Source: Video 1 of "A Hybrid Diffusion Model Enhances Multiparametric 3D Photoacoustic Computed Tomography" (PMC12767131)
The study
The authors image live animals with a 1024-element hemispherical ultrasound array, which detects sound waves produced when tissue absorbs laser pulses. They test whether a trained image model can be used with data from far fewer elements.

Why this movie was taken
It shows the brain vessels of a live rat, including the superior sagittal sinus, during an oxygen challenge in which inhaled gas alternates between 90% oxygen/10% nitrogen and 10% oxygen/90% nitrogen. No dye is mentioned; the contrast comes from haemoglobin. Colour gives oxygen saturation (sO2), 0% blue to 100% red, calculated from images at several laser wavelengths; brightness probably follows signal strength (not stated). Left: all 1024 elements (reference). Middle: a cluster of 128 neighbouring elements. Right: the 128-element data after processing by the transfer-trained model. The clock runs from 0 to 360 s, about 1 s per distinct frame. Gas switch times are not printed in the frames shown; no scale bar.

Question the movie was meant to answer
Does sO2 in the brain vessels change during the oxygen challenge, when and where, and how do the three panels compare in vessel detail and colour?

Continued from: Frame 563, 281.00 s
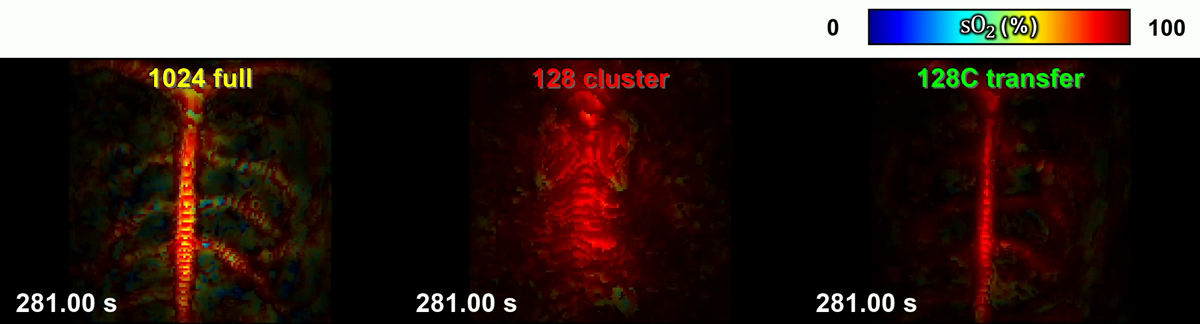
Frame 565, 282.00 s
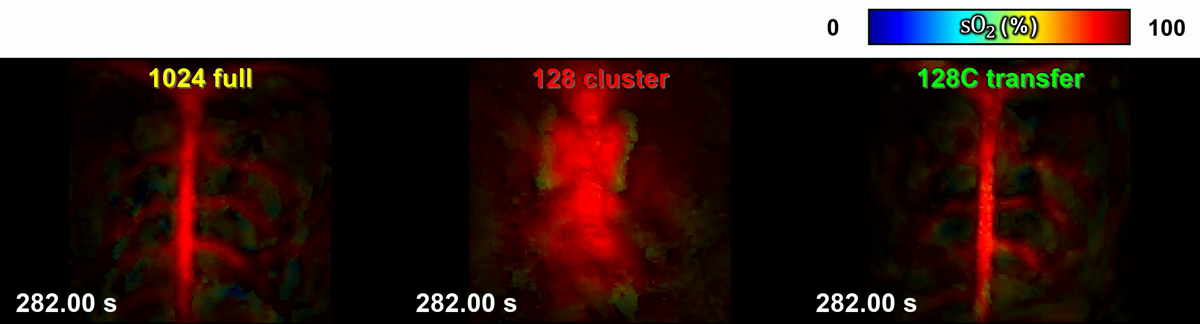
The rat's brain still has its regained venous oxygen, so the 280 s dip was not the start of a second hypoxic fall. Within 1 s the full-array superior sagittal sinus loses its stripes and reads smoothly high, and its branches become continuous and high again. Blood losing oxygen after a switch to 10% oxygen would keep falling, so arterial delivery is probably still ahead of what neurons and glia remove.

The cluster's ripples clear in the same second, which fits shared movement ending, probably a breath or body shift. Its middle-value lobe edges persist where they were, without matching reference vessels, so they remain likely smear.

The transferred model's branches return, so their faintness at 281 s was not lost blood flow. Its sinus stays high but turns slightly speckled just as the reference becomes smooth. Because the model starts from the cluster data, which have smoothed, the specks probably come from processing.

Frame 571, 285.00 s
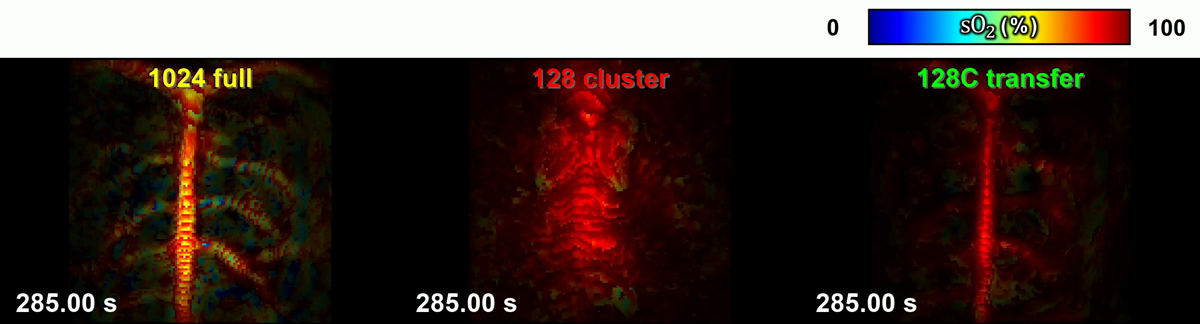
The rat's brain most likely still has its regained venous oxygen, although the full-array superior sagittal sinus ends the interval in another abrupt dip. The side branches show stripes at 283 s while the sinus stays high, then both read smoothly high at 284 s; by 285 s the sinus alternates between high and middle bands and the branches have fallen again. A return to 10% oxygen would first have to lower arterial supply and then drain the veins gradually, as it did after 140 s, so one second is too fast for this loss.

The cluster breaks into sharp ripples at 285 s but stays high, as does the mildly beaded sinus in the transferred model, so shared movement is likelier. The model's branches fade at the same moment, probably from lost signal alignment rather than lost flow.

Disturbances at 281, 283 and 285 s are 2 s apart, like those near 55 and 81 s, and do not keep a 6 s beat. Breathing close to a half-multiple of the frame rate could give such alternation, but this remains a guess. A second hypoxic fall would have to persist beyond this frame.

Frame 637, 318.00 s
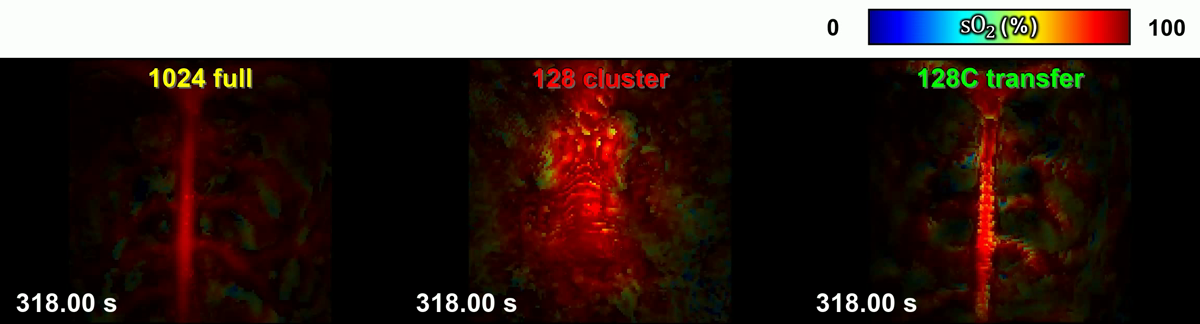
The rat's brain keeps its regained venous oxygen, so the 285 s dip was not a second hypoxic fall. The full-array superior sagittal sinus dips to about 77-82% at 286 s and then at every other second from 287 to 297 s, reading smoothly high in between. Blood cannot cycle oxygen through the lungs in 2 s, so this long, regular run is the clearest sign of a rhythmic movement beating against the frame rate; breathing is the likeliest source, though not recorded. Banded dips at 311, 312 and 314 s are also too brief for gas exchange and coincide with cluster ripples.

Under this, the quiet seconds of all three panels move a few points deeper into the high end: the reference goes from about 90% just after recovery to about 93% by 300-318 s. The last part of reoxygenation therefore seems slow, as lung and tissue stores refill and flow raised by hypoxia perhaps settles.

At 318 s the cluster ripples and the transferred model beads its sinus with middle values and stripes its branches, while the reference is smooth but close to the ceiling. The disturbance is probably shared, with the model inheriting its input's error, although its sinus largely escaped at 312 s.

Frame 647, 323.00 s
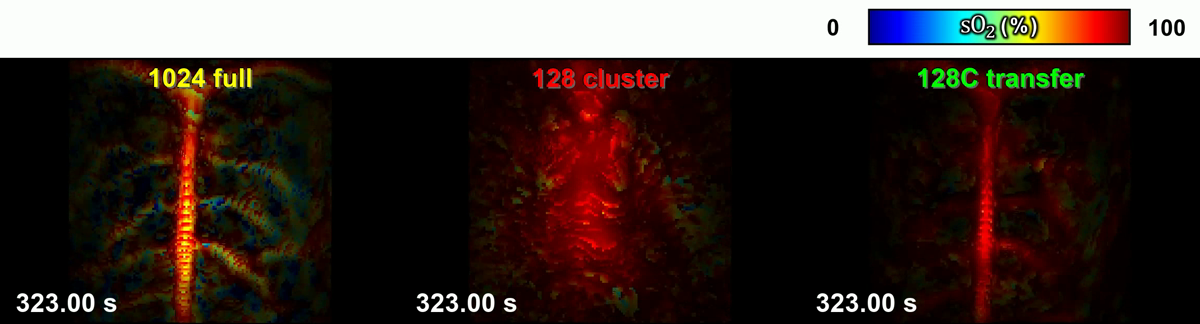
The rat's brain most likely keeps its venous oxygen, although the interval ends in another abrupt low reading. The full-array superior sagittal sinus and its branches read smoothly high from 319 to 322 s, so arterial delivery still outpaces use by neurons and glia. At 323 s the sinus breaks into high and upper-middle bands, and the branches fall to striped middle and low values. Branches reading below the sinus they feed, with abrupt low spots near their junctions, do not fit mixed venous blood or a 1 s gas response; movement between wavelengths is likelier.

The reference brightens from deep to clearer high readings between 318 and 319 s, too fast for a real saturation change. The cluster ripples clearly at 318 s, so movement had probably pushed the reference to the ceiling of the scale for that second, the opposite error to the dip at 323 s.

The cluster ripples again at 323 s and the transferred model's sinus stays high, though its branches dim. At 318 s it was the model that showed middle values and the reference that did not, so the two respond differently to the same movement.

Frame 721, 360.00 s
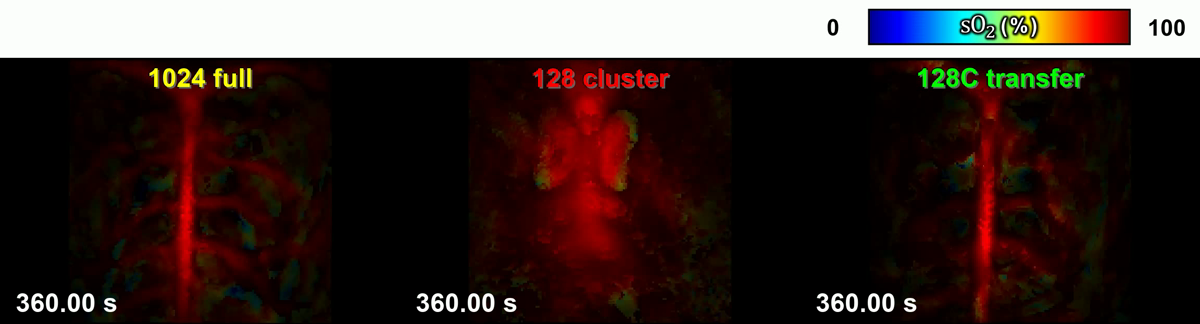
The rat's brain ends the recording with its regained venous oxygen intact, so the 323 s low reading was not the start of a second hypoxic fall. Apart from one-second banded dips, deepest at 326 and 357 s (about 69%) and milder at 333 and 341 s, the full-array superior sagittal sinus and its branches read high to 360 s, about 90 s after recovery. Its quiet seconds now lie at about 95%, back to the level before hypoxia without clearly exceeding it, so delivery and use by neurons and glia have returned to their starting balance. The sequence therefore contains one clear hypoxic episode: a fall after about 140 s, a low balance from about 196 to 252 s, and faster reoxygenation by 270 s. A gas switch in the last few seconds could still go unseen.

The cluster ripples less often than before but does so again at 326 and 357-358 s, so movement has not stopped. Its upper lobes slowly separate and one hollows out while the reference vessels keep their form, so this is probably changing smear, not altered blood flow.

The transferred model keeps a narrow, high sinus through the dips, but by 354-360 s it adds low-value patches beside its upper part and leaves its branches more broken than the reference's. It follows the sinus's oxygen more reliably than that of the small veins.

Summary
The rat's cortex drains blood through surface veins into the superior sagittal sinus. Haemoglobin's saturation there reflects arterial oxygen delivery minus use by neurons and glia. From 0 to about 134 s the sinus and its branches read high, near 95%, interrupted by many one-second banded dips that are probably movement between wavelengths. All panels then slipped, and after 143 s the whole network lost oxygen: the full-array sinus was near 72% by 148 s, 55% by 163 s and 26-30% by 197 s. This fits a switch to 10% oxygen, with tissue still extracting oxygen from a poorer arterial supply. Saturation stayed near 25% until about 252 s, suggesting a new balance between delivery and use. Near-zero readings at 194, 213, 233 and 252 s lasted about a second and were probably movement errors, as were jumps to 45-60%. Recovery began near 253 s, passed 60% by about 262 s and reached 80% by 270 s, then crept back to about 95% over the next minute. Vessel dilation probably accompanied hypoxia, but no clear widening was visible.

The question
The movie answers partly. It clearly shows one sustained fall and recovery of venous saturation, in the sinus and branches together. Unprinted switch times leave response delays unknown. The depth is uncertain because the panels disagree: on the plateau the sinus read about 26% in the reference, about 22% in the model and at or below about 12% in the cluster, and light loss may bias all three. The full-array reference resolves the sinus and finest branches, but swings most with movement (19, 72, 112, 184-185, 357 s). The 128-element cluster follows the swing but smears the vessels and ripples in the same seconds. The transferred model restores a narrow sinus, follows its fall and recovery, and mutes the dips, but turns high early along the lower sinus from 257 s, reads the branches lower than the reference in hypoxia (about 13 against 21%) and draws them less completely (198, 360 s).

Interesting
1. The venous network lost oxygen over roughly 50 s but regained most of it in under 20 s, then took up to a minute more for the last few points. Haemoglobin's sigmoid binding curve, lung washout and hypoxia-raised breathing or flow could all contribute. I am fairly sure of the asymmetry, less of the slow tail or of either cause. Repeated, time-stamped switches with arterial blood gases, ventilation and blood-flow recording would separate them.

2. Venous saturation levelled off low without visible partial recovery, drifting down 2-3 points, and showed no clear overshoot afterward. Increased flow may therefore have only partly offset the oxygen loss. In people breathing 10% oxygen the sagittal sinus fell only to about 49% (PMC4904346), so the rat was either more hypoxic or its reading is biased low. Calibrated saturation, vessel diameter and flow measurements would test this.

3. Brief excursions came in regular runs: about 6 s apart at 112-130 s, about 5 s apart for much of 203-230 s, and every 2 s at 53-57, 79-83 and 285-297 s. Breathing sampled about once a second could produce such beats, and a change in breathing rate would shift them. Movement is likely, because all panels are disturbed in the same seconds; a breathing origin is a guess. Respiratory gating or a changed ventilator rate should shift or remove the excursions.

